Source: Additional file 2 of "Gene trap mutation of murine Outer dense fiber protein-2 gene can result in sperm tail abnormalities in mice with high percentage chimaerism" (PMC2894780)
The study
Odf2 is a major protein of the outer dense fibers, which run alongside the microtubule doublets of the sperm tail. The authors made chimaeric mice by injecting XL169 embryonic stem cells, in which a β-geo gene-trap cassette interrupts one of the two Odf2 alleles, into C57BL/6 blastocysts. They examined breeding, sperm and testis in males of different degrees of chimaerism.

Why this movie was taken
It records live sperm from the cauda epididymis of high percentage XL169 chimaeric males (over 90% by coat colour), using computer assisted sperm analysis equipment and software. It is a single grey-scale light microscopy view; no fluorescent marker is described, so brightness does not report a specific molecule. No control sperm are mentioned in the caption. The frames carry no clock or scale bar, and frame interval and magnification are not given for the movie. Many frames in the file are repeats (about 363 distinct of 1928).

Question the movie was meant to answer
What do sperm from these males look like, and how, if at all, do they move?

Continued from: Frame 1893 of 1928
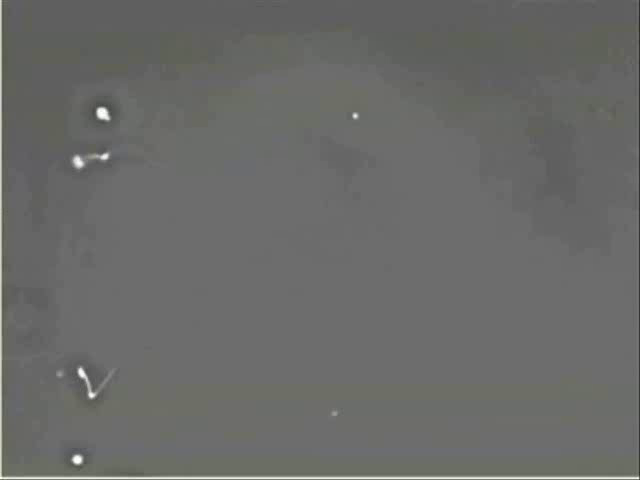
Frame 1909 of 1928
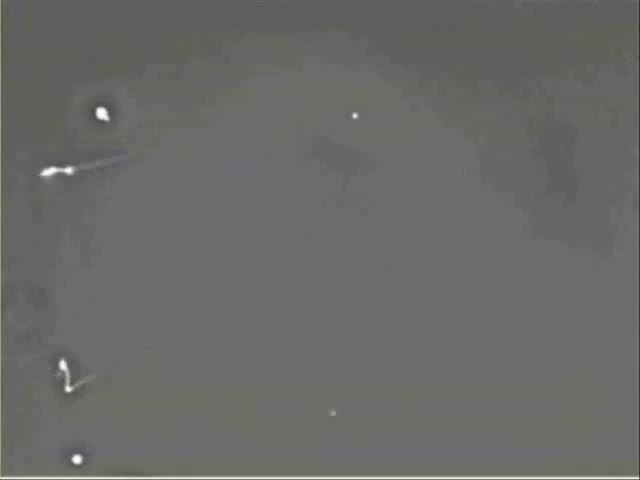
The flexible sperm completes a bend and straightening stroke while swimming head first. Its bright point first surges forward as the head dips and the midpiece tilts to about 45 degrees; the head then swings forward, bringing the midpiece almost into line with the long trailing tail. Bending and straightening during progress fit dynein-driven beating through a compliant junction. Its head narrows as the tail becomes visible again, which still fits rolling or out-of-plane beating.

The kinked sperm travels only about two-thirds as far, reaching the faint stationary speck ahead of it as its path turns slightly upward, continuing its clockwise arc. Its midpiece first rotates clockwise as the tail angle closes to roughly 55 degrees; the tail then reopens to about 75 degrees, yet the midpiece barely swings back. This supports unequal bend and recoil strokes as a source of steering, and shows that tail opening need not reverse the front's rotation. The kink remains unstraightened, its cause still unknown.

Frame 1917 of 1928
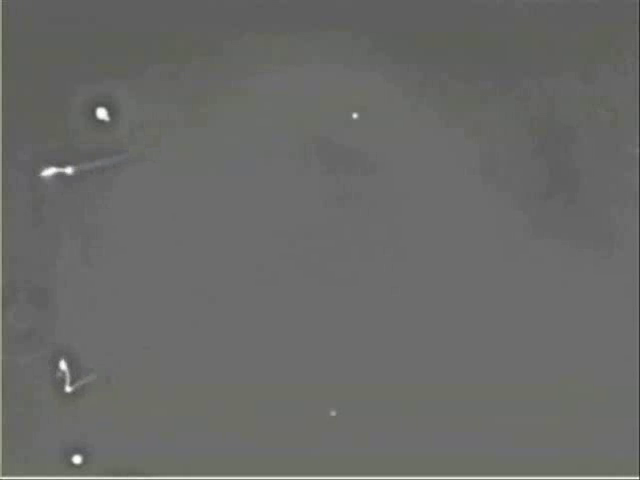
Neither sperm changes position or shape over this interval: the flexible cell stays nearly straight and the kinked cell keeps the same angle, with only compression flicker around them. Two cells that were beating independently would hardly stop together in mid-stroke, so these are probably repeated images of one moment. The stillness is therefore not evidence that dynein activity paused or that either cell ran out of ATP.

The evidence stays as it was. One sperm bends sharply behind its midpiece but can straighten and swim head first; the other propels itself along a curving path through a bend that never straightened in any sampled view. Both tails can generate thrust, so the visible difference lies in how the junction holds its shape. Whether reduced ODF2, a retained droplet or osmotic swelling accounts for that cannot be decided from two cells of unknown genotype without control sperm.

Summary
A mouse sperm swims when dynein slides its axonemal doublets and bends the tail; outer dense fibers stiffen the tail and help it carry that force. Two active sperm do this here with different shapes. The first, sharply bent at a bright point behind its midpiece (frame 1), swims a nearly closed clockwise loop by frame 725 and goes on circling. Its bend opens and closes, mostly between about 70 and 105 degrees and once to about 125, but never straightens or changes side in sampled views. Its midpiece rides almost side-on, head slightly ahead on the inside of the turn, and rocks, probably in recoil from tail bending (973–1177). It leaves the field after 1177; a kinked sperm that is probably the same cell, because the gap fits its speed and curvature, re-enters by 1473 and curves on to 1909. The second enters by frame 653, straightens and bends to alternate sides (665–965), then slows, stays sharply bent (1133–1177) and forms a loop (1421). The loop opens at 1525, re-forms on the opposite side (1533–1613) and opens again by 1661; the cell leaves on a very different course with reversing bends, nearly straight at 1909. The compact body beside the first cell and a third probable sperm at the edge never swim; shared shifts of the immotile bodies are probably stage movements.

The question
Partly answered. Sperm from these males can be motile: both active cells travel relative to immotile bodies, one along a curving path with a lasting bend behind the midpiece (1–725, 973–1177, 1473–1909), the other head first through a flexible junction, interrupted by a stall and two coils (965, 1133–1661, 1781–1909). The bend therefore does not abolish propulsion, though circling limits net progress. The movie cannot show how common these forms are, actual speeds or beat frequency, because two cells were followed without scale, frame interval or control sperm. Nor can it link the bend to ODF2: neither cell's genotype is known. Later work describes XL169 chimaeric males as infertile with bent flagella [PMC6776547], but nearly 30% of control mouse sperm from the distal epididymis also had bent tails in another study, and low osmolarity raised the share with hairpin bends [PMC9941515].

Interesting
1. Both sperm bend at a bright point behind the midpiece, visible at 973 and 1661. This could be a retained droplet or a weak midpiece–principal piece junction; mouse sperm lacking ODF4 combine hairpin tails with a droplet retained there [PMC9941515]. The shared site is clear; the cause is uncertain. Droplet and annulus (SEPT4) staining, electron microscopy and wild-type sperm in media of different osmolarity would help separate these.

2. The second sperm stalls, coils on one side, then the other, and recovers (1133–1781), heading roughly back toward the side it came from. Dynein activity may have become temporarily one-sided, a compliant tail may have buckled, or the cell may have stuck briefly to the glass. I am confident of the recovery and the change of course, not the mechanism. High-speed imaging with calcium and ATP reporters, plus micropipette stiffness tests, could distinguish them.

3. The kinked sperm keeps turning clockwise, its midpiece holding on average about 75 degrees to the direction of travel while bend and recoil strokes rock it (20–1909). Lasting asymmetry may steer it, but surface interactions or rolling could contribute. I am moderately sure that shape matters. Three-dimensional tracking near and away from surfaces, across many bent and straight sperm with allele-specific genotyping afterwards, could test this and any ODF2 link.

